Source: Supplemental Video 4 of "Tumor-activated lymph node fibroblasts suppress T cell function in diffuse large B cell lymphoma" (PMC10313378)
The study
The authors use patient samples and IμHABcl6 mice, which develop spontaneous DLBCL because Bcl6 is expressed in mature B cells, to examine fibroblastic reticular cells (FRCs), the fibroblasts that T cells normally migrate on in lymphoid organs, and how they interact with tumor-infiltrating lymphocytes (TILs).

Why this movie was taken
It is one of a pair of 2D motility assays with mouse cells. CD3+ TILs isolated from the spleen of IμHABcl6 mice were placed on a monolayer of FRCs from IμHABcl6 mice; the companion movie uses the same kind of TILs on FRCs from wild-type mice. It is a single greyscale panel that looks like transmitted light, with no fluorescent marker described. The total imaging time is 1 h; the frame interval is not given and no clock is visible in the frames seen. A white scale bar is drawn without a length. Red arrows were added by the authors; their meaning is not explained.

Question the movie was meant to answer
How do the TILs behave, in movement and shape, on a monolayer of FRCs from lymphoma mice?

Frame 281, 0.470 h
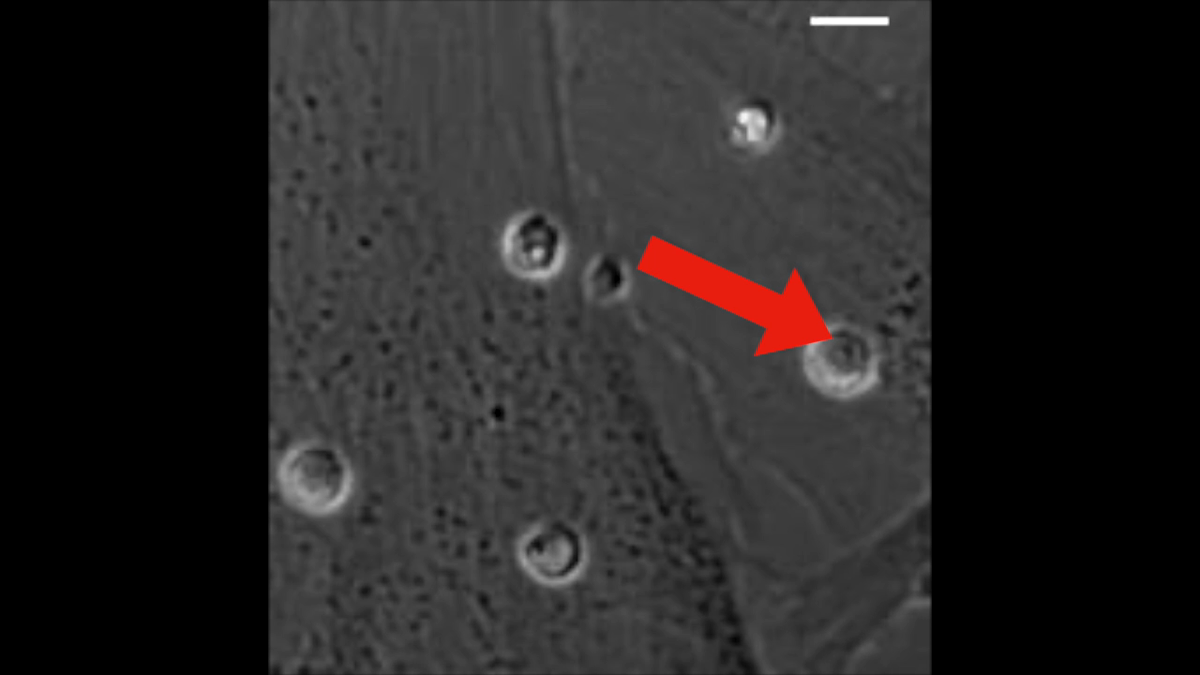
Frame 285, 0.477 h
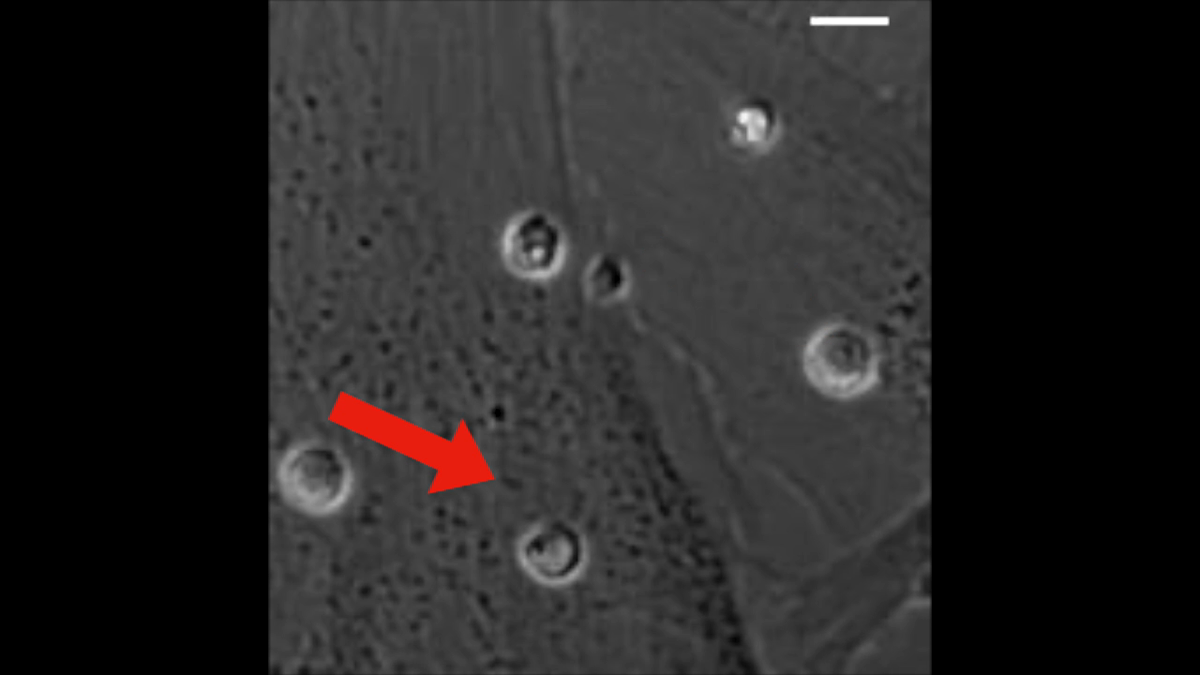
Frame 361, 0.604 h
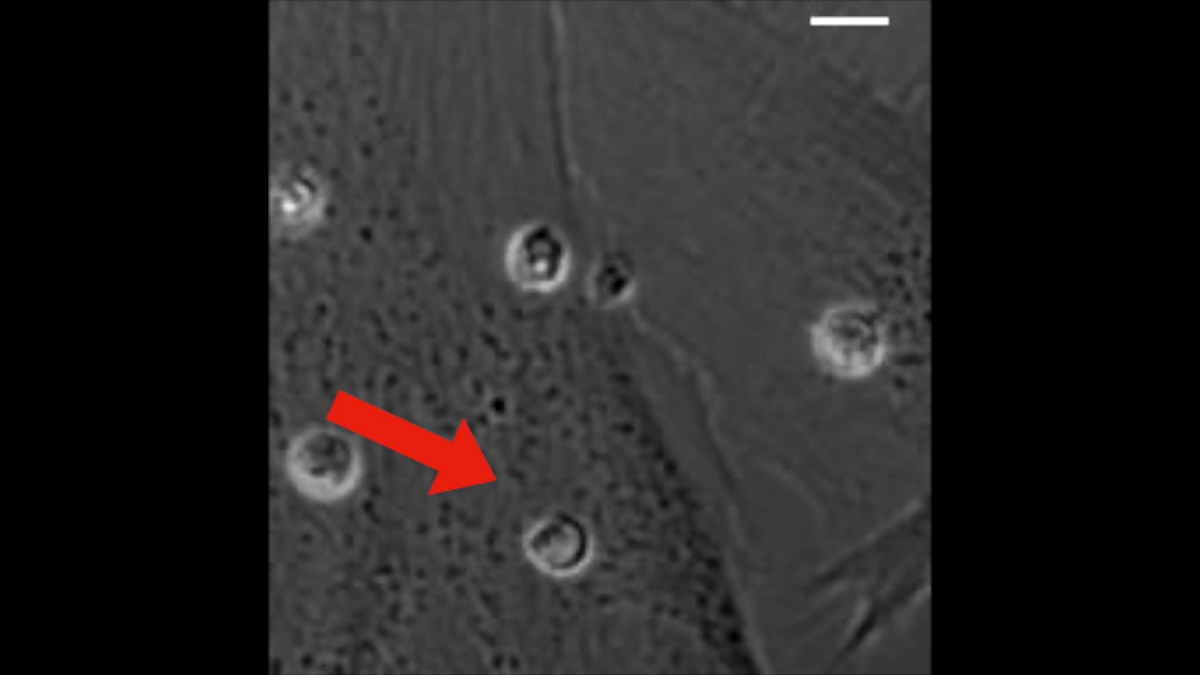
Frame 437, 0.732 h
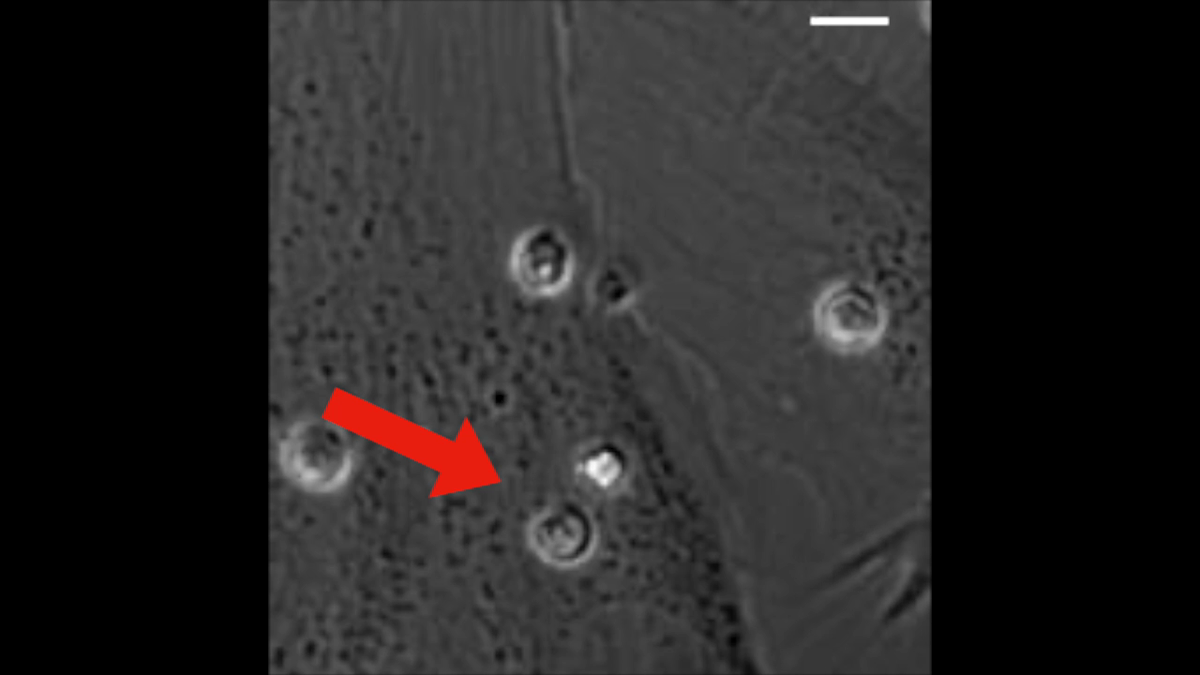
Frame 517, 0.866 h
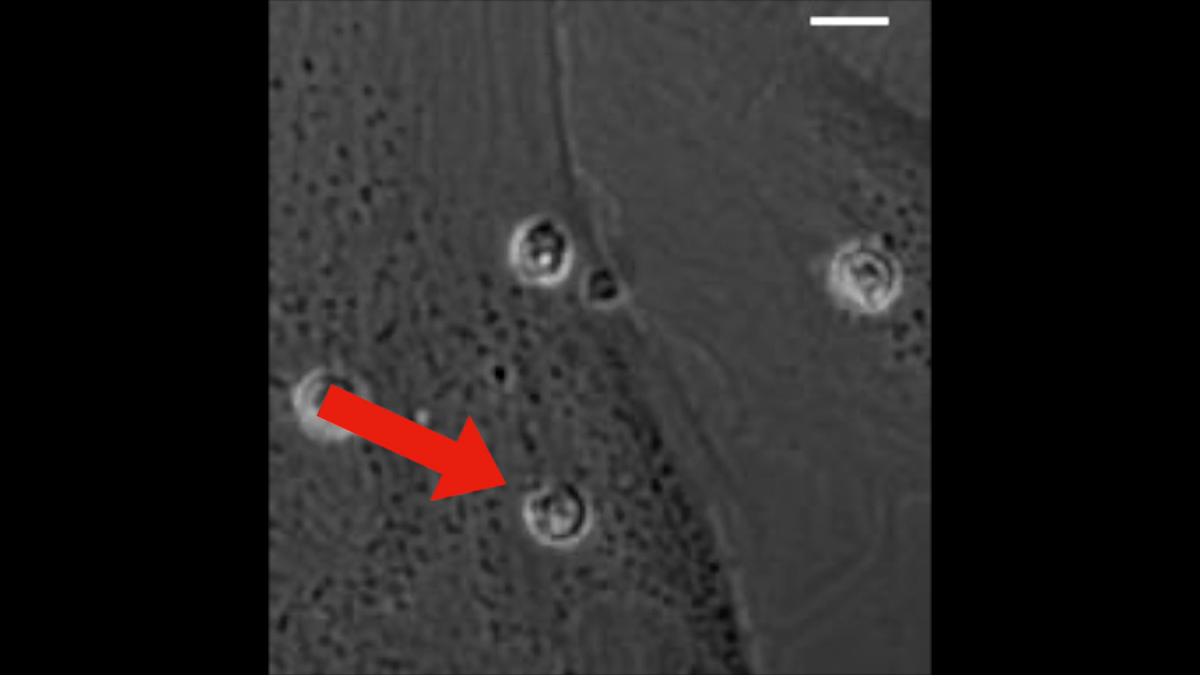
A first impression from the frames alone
A landed TIL drifts briefly, then becomes locked to the FRC's internal organelles. Seen: after landing near 0.17 h, the TIL slides roughly a third of its diameter relative to the large dark FRC organelle by about 0.47 h. From then to 1.000 h the TIL-organelle offset stays nearly constant by eye, although both travel about one TIL diameter. The notes report co-movement only late; the new point is a change from slip to lock near mid-movie. Its halo is also thinner and dimmer than those of the other attached TILs, with a dark inner outline. Inference: the adhesion may mature until it is coupled to the FRC cortex, or the FRC may cup or partly enclose the cell. Both would block crawling even in a T cell that can still protrude, as its temporary blunt point during the locked phase suggests. Established: T cell crawling needs adhesion turnover.

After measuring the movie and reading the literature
Landed T cell slows and rides the fibroblast
One T cell that landed on a lymphoma fibroblast slid about a third of its own width over roughly 20 to 30 minutes, slowing gradually, and then travelled mostly with the fibroblast's contents; whether it was truly locked to them cannot be decided from this movie.

The claim that a landed T cell becomes locked to the fibroblast's organelles cannot be settled here. There is no adhesion, actin or membrane label, no z-stack and no washing test, and the finding rests on one cell.

Part of the observation is real. The movie has 120 distinct views. From view 22 the cell shifts about 22 px, or 0.35 diameter, relative to the large dark organelle by view 56. It then moves about 73 px while the organelle moves 68 px, so their endpoints agree, as the reader said. But the slide does not end at 0.47 h. The offset grows to 31 px near view 80 and then falls to 24. The best break is at view 77, or 65 with a noisier tracker, and the sideways slip fades over successive windows.

The reference organelle is 2.4 diameters away, in a stream that moves at up to 2 px per view on the left while the neighbouring fibroblast barely moves. I therefore measured the cell against the texture around it, with control texture points treated identically. The early sideways slip of 14-17 px stands clear of the control error (2.8-5.7 SD with the linear flow model). During the supposed lock, about 22 px of upward slip remains, but this is only 1.4-4 SD, depending on whether errors persist between windows. It neither proves slip nor shows a lock.

The upper T cell, the only other one I could measure, slips about 50 px, stalls around views 70-80, then rides and slips again. So 2 of 2 measured T cells slow down, at similar times. In the wild-type movie, the one final rounded cell slides about a third of its diameter over 10 views while the nearby texture stays almost still. It was not locked, but one cell for 4.5 minutes is not a control.

The dim halo is real, yet present at view 22 and little changed, and crops show no enclosing rim. This gives enclosure no support.

The simplest account is a round, poorly crawling, attached T cell coming to rest and being carried by a rearranging fibroblast. The source paper reports slower, rounder T cells on these fibroblasts and, with human cells, ICAM-1-dependent slowing, but shows no fibroblast-relative motion in the text passages, Figure 7 or Supplemental Figure 6. Transport of beads with fibroblast actin is known. What remains is a caution, from one field: laboratory-frame tracks of slow T cells can include fibroblast motion.

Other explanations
1. Adhesion maturing into firm coupling to the FRC cortex (about 20%). For: sideways slip ends near 0.65 h; late slip is not clearly above control error; the paper shows higher ICAM-1 on DLBCL-FRCs and IμHABcl6-FRCs, and ICAM-1 blocking frees human T cells. Against: one cell; no switch at 0.47 h; some late windows slip at z about -3; the upper TIL stalls, then slips again by about 10 px. Untested by any marker.

2. FRC cupping or enclosing the TIL (about 5%). For: dimmer halo, dark inner outline. Against: halo already dim at view 22 and little changed; no FRC rim seen in crops. No z information, so not excluded.

3. Whole-field drift as main cause of co-movement (about 5%). Against: late motion differs by region, -2.0 v -0.1 px/view; offsets cancel drift.

4. Reference or tracking effects making a gradual stop look like a lock (about 5% as the whole story, but it contributes). For: single organelle 2.4 diameters away in shear. Against: both trackers agree on near-constant endpoints.

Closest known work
Nearest opened for the behaviour: PMC5299216 (opened in passages). A bead bound to a fibroblast lamellipodium moves at the speed of the underlying actin (46 v 51 nm/s), and the paper cites a surface bead that first diffuses, then engages the cytoskeleton and is transported. Same: object on a fibroblast surface is carried, with a free-to-coupled switch. Left as new: a living TIL on a lymphoma FRC, one cell, without proof of coupling.

PMC10313378 (source, opened): same assay; slower, rounder TILs, and ICAM-1-dependent slowing tested in human cells. Differs: no substrate-relative tracking.

PMC4755752 (opened in passages): FRC-made LPA limits T cell over-adhesion. Differs: no carrying by the FRC.

PMC2994845 (not opened; abstract opening): calpain 2 controls LFA-1 adhesion turnover in migrating T cells. Differs: no FRC.

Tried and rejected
Single-organelle reference: misleading alone because of distance and shear. Annulus flow gave 25 px late upward slip but ignores shear. The 2-view linear fit gave -24 px for the TIL but -11 px for the organelle. Longer tracer windows lost fast regions. My first reading that residual slip disproves a lock was withdrawn: bootstrap errors within windows (0.5 px) were far too small, and control texture gives 5.5-15 px. Circle-fit centres were noisy in x (SD 4.1 px). The left TIL could not be tracked near the border and TIL 1 tracking was unreliable (minimum NCC 0.27). The small dark object moves (+7, -13) px against local texture in views 54-118, but its identity is unknown and it sits on an FRC boundary, so it was not counted. A fluid push is unlikely since TIL 2 slid right while the upper TIL slid down.

